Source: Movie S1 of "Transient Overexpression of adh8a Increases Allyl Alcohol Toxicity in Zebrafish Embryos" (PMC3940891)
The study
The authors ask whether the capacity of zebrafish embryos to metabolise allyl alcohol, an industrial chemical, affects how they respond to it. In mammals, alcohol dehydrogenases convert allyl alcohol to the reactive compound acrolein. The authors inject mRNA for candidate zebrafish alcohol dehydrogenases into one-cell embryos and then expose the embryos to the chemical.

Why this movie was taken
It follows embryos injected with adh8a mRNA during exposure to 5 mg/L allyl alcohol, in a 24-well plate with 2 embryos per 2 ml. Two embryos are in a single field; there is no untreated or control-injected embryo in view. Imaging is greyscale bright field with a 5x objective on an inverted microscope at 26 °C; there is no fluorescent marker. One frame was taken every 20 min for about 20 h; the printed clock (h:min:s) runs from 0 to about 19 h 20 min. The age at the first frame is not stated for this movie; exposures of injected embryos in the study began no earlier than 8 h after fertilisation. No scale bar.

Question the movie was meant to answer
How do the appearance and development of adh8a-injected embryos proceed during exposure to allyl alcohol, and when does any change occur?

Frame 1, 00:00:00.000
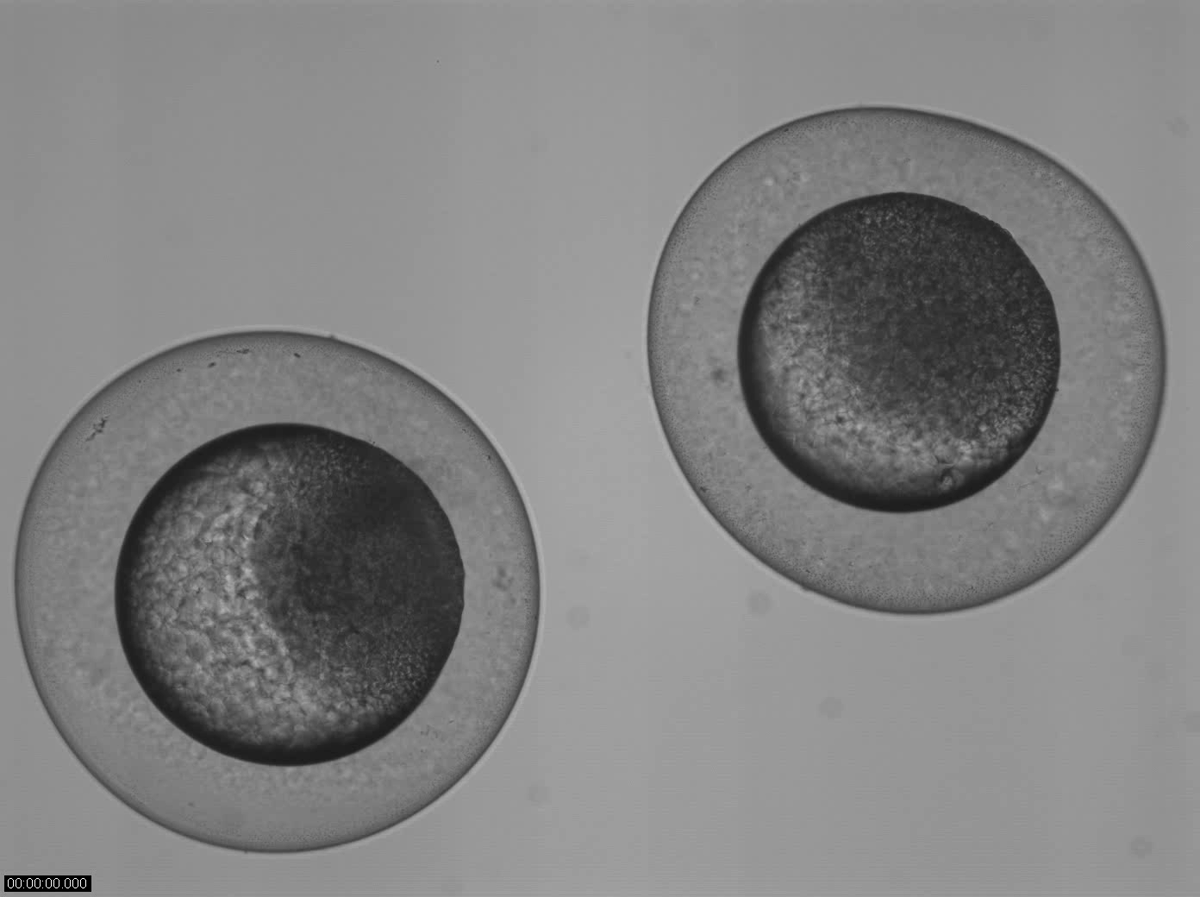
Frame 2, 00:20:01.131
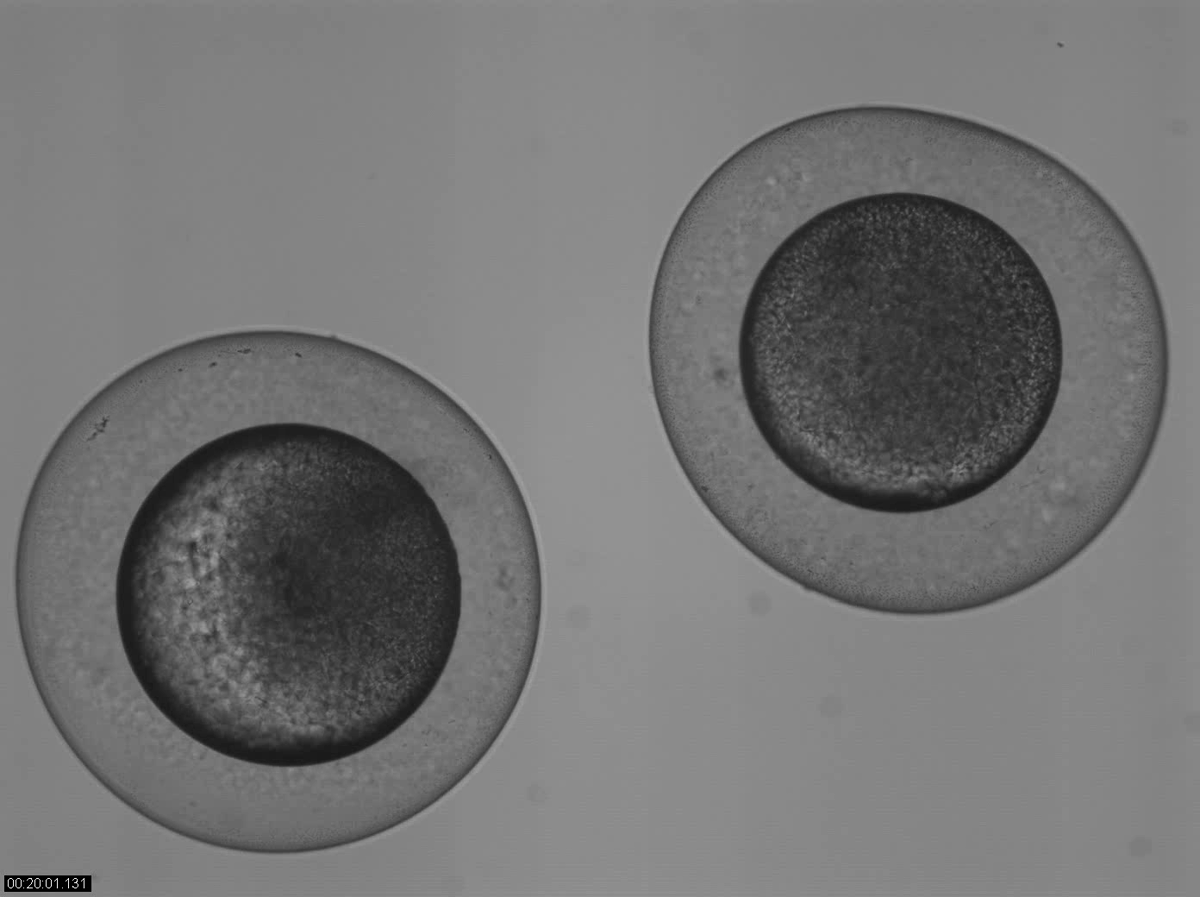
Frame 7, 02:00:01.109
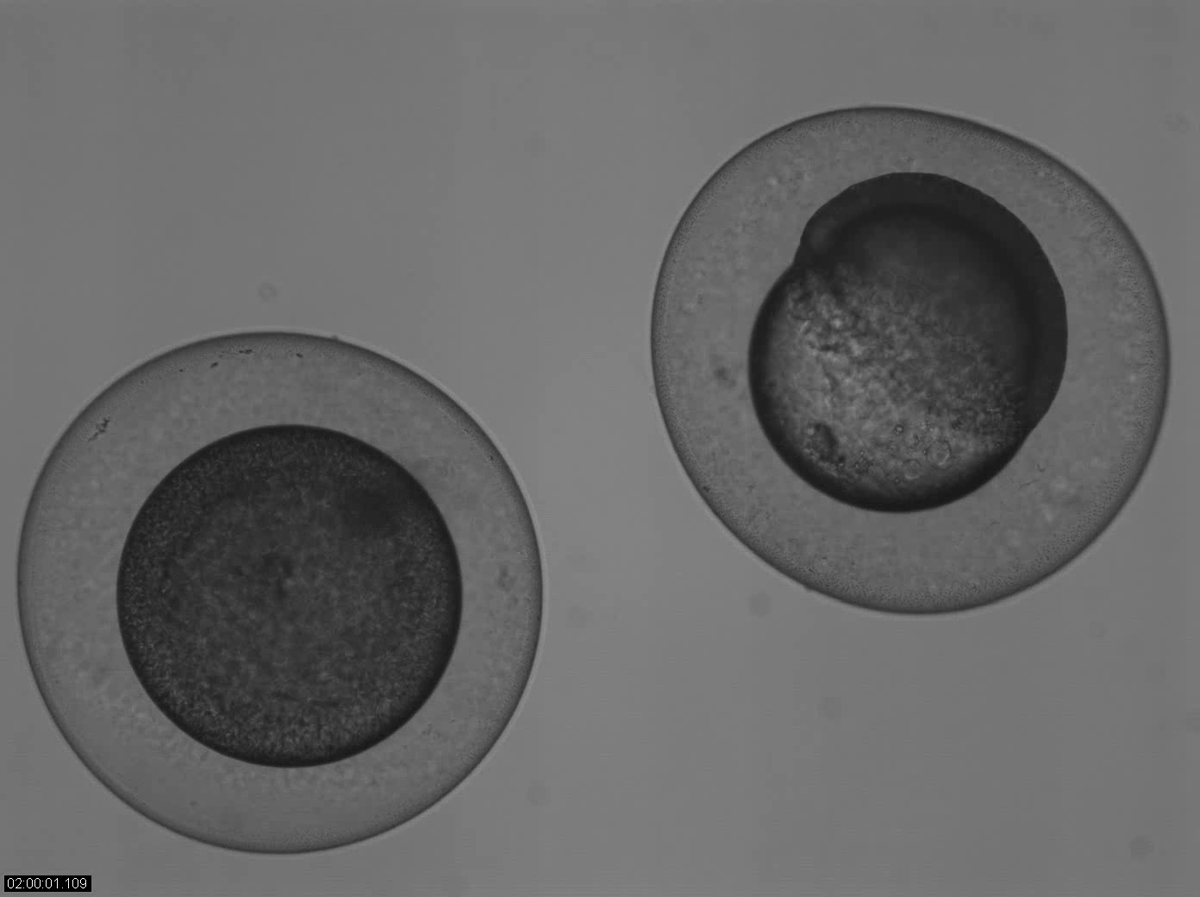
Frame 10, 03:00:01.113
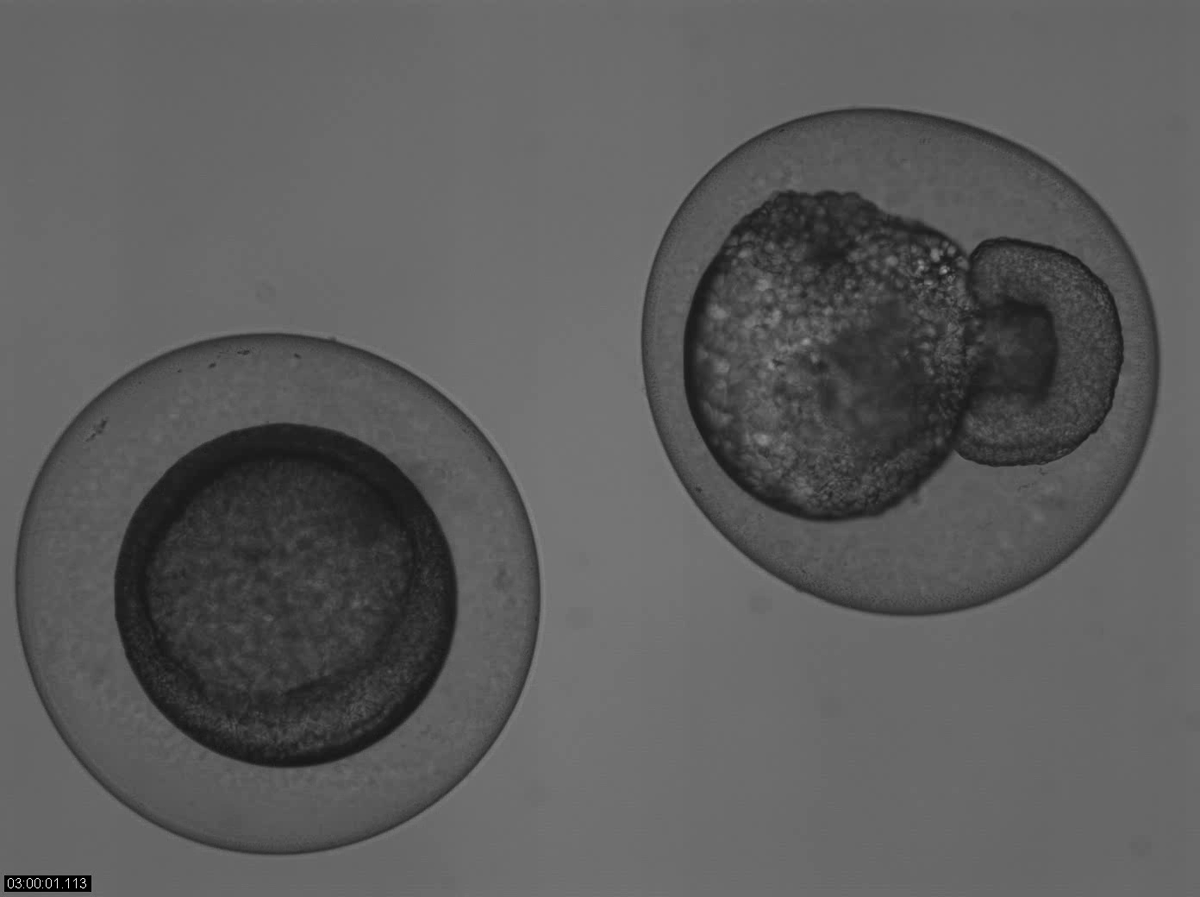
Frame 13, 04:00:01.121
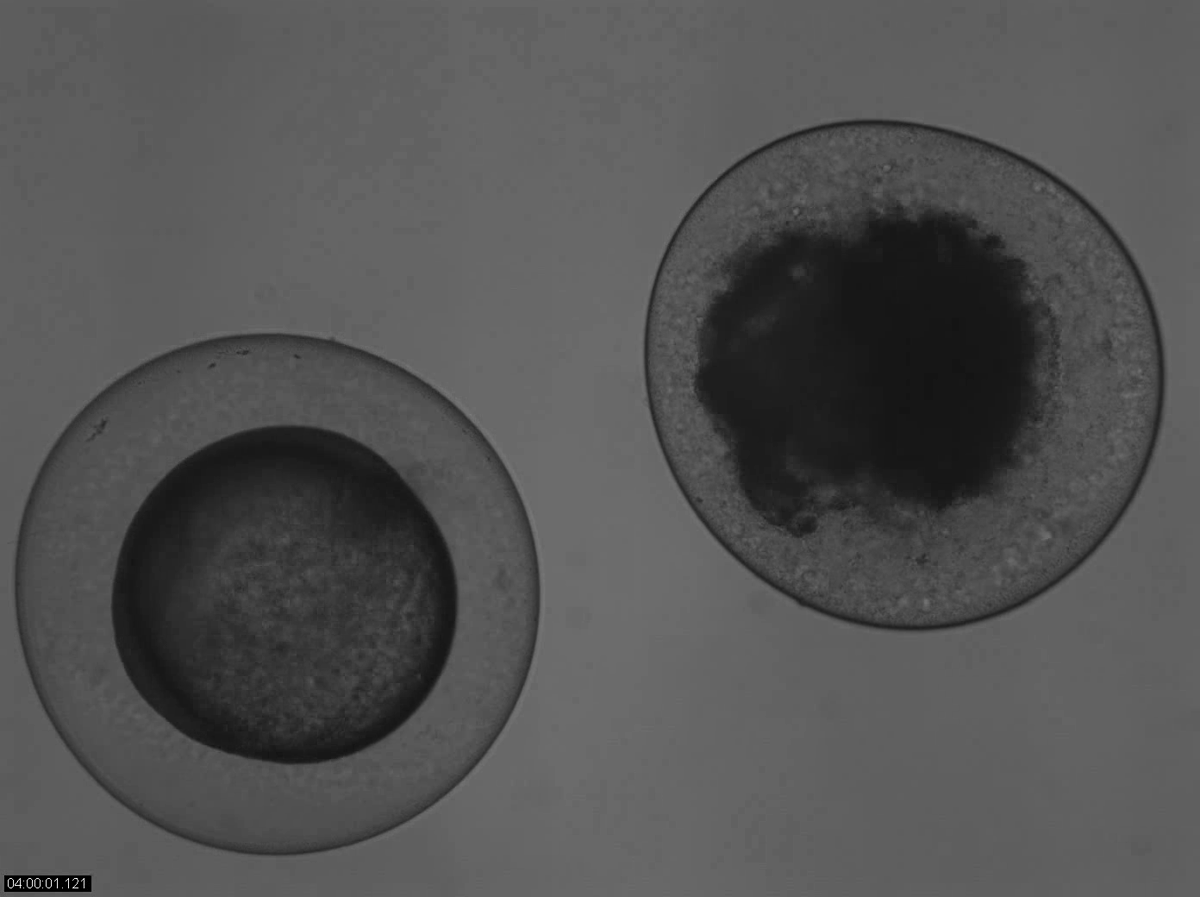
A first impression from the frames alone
Blastoderm reverses epiboly and pinches into a cup before the yolk bursts. The frames show a covered, round embryo (frame 4), a thick cap stepped against bare yolk (frame 7), a C-shaped cup on a plug of yolk (frame 9) and a narrower plug with a larger exposed lobe (frame 10). The yolk spills only after this. The order of retraction, constriction and rupture suggests an organised mechanical failure in which a contractile margin outlives its anchorage to the yolk, not general lysis. Inference: the chemical may first disable yolk-side anchoring or cortex while actomyosin still works. Similar shapes are known when margin constriction or yolk-cell endocytosis is disturbed, but a shared mechanism is not shown here.

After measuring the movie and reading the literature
Embryo's cell cap strangles the yolk, which bursts
In one of two chemically exposed zebrafish embryos, the rim of the cell cap narrowed like a drawstring about halfway over the yolk, yolk moved out from under it and the yolk then broke down, a sequence already known from particular mutants and gene knockdowns; whether the chemical caused it was not tested.

What could not be tested comes first: there is no control embryo, no second movie and no label for actin, myosin or calcium. The event occurs in 1 of 2 exposed embryos, so its cause and mechanism are open.

Zebrafish blastoderm normally spreads over the yolk as a cap whose rim closes slowly, helped by a contractile band in the yolk cell. In the right embryo the rim narrows far too early. The embryo is round until frame 6. Opposite notches then appear at the cap edge, and the distance between them falls from 0.90 to 0.61 of the embryo diameter by frame 9, mostly within one 20-min interval. The cap side shrinks from 51% to 29% of the projected area by frame 10. The outer distance stops falling after frame 9, but the yolk plug inside the cup halves, from 154 to 80 px. Disintegration follows in frames 11-12. The left embryo forms no notches in the same test.

Epiboly reversal is not shown. The 'covered' embryo of frame 4 is seen from the animal pole; bare yolk was visible in frame 1. The left embryo looks just as covered, then completes epiboly. The right embryo rolls into profile at roughly 50% coverage.

The claim that rupture comes later holds only for gross spill. Yolk granularity below the rim is near reference in frames 7 and 9, slightly raised in frame 8 and clearly raised in frame 10, when the yolk outline is already lumpy.

The best explanation is early marginal constriction expelling yolk. The betty boop mutant does this at 50% epiboly in 20-30 min, and nrz knockdown contracts the ring early through calcium. Yolk weakness with passive retraction, as in strong rab5ab morphants, remains possible. That anchorage fails while actomyosin survives is inference.

The trigger is uncertain. The paper starts injected exposures at 8 hpf to discard injured embryos, but the left embryo's stage suggests this movie began near 4-5 hpf (inference). Injection injury is a serious rival, although nearly all adh8a embryos die near this dose and screened, unexposed ones mostly survive.

The source paper calls the outcome coagulation and describes no shape change; its figures on this experiment show larvae, mortality or chemistry. The mechanics are known; only a chemical trigger would be new, and it is untested. The deciding experiment is exposed and unexposed injected siblings, mounted laterally, at 1-2 min intervals with actin and calcium reporters.

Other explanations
1. Yolk-cell weakness first, with the blastoderm passively rounding up. For: high-dose rab5ab yolk morphants stall at 50%, retract and burst; outer chord static in frames 9-10. Against: the plug halves in that interval and yolk granularity is near reference in frames 7 and 9. About 30%.

2. Injection injury or poor egg quality as trigger. For: mRNA goes into the yolk, and the paper delays injected exposures to 8 hpf or later to discard injured embryos, yet the left embryo's thickened rim at 2:40-3:00 and completed epiboly by about 6:20 suggest the movie starts near 4-5 hpf (inference), or that both embryos are delayed. Dark patch and vesicles on the vegetal yolk. The sibling lives about 8 h longer. Against: nearly all adh8a embryos die at about 5 mg/L; adh8a-injected embryos at zero dose in other tests show 0-10% mortality, though after that screening. About 30%.

3. Viewing angle. Explains the apparent frame 4-7 retraction (about 85%), not the cup of frames 9-10.

4. Unordered general lysis. Does not explain the symmetrical neck; under 5%.

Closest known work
NEAREST: PMC2652113 (opened), betty boop/MAPKAPK2 maternal mutant. Same: margin constricts at 50% epiboly in 20-30 min and the yolk bursts; in hypertonic medium the blastoderm pinches off. Differs: genetic, all embryos affected; it says the defect was not seen in other mutants or by pharmacological treatments. What is left as new: only the possible chemical trigger, untested here.
PMC4632309 (opened): review; nrz loss releases calcium in the yolk syncytial layer and contracts the ring too early, detaching the cells. Knockdown.
PMC8585776 (opened): high-dose rab5ab yolk morphants stall at 50%, constrict ahead of the margin, retract and burst. Knockdown.
PMC12912265 (opened): camsap2a mutants elongated and delayed but complete epiboly.
PMC3798184 (opened): ethanol disrupts yolk microtubules, adhesion and epiboly; passages read show no constriction or bursting.

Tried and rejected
- Shortest-chord neck measure: picked arbitrary chords even in round frames; replaced by convexity notches.
- Epiboly reversal from frame 4: animal-pole view hides the margin.
- Same neck in the left embryo: none.
- My own first claim that yolk damage is evident by frame 7: granularity there (0.077) is within the bare-yolk reference (0.074, 0.091), so withdrawn for frame 7 and weak for frame 8; frame 10 stands.
- Outer chord does not fall from frame 9 to 10, against continuous outer tightening; only the inner plug does.
- Chemical precedent: six searches found none; open titles and abstracts only.

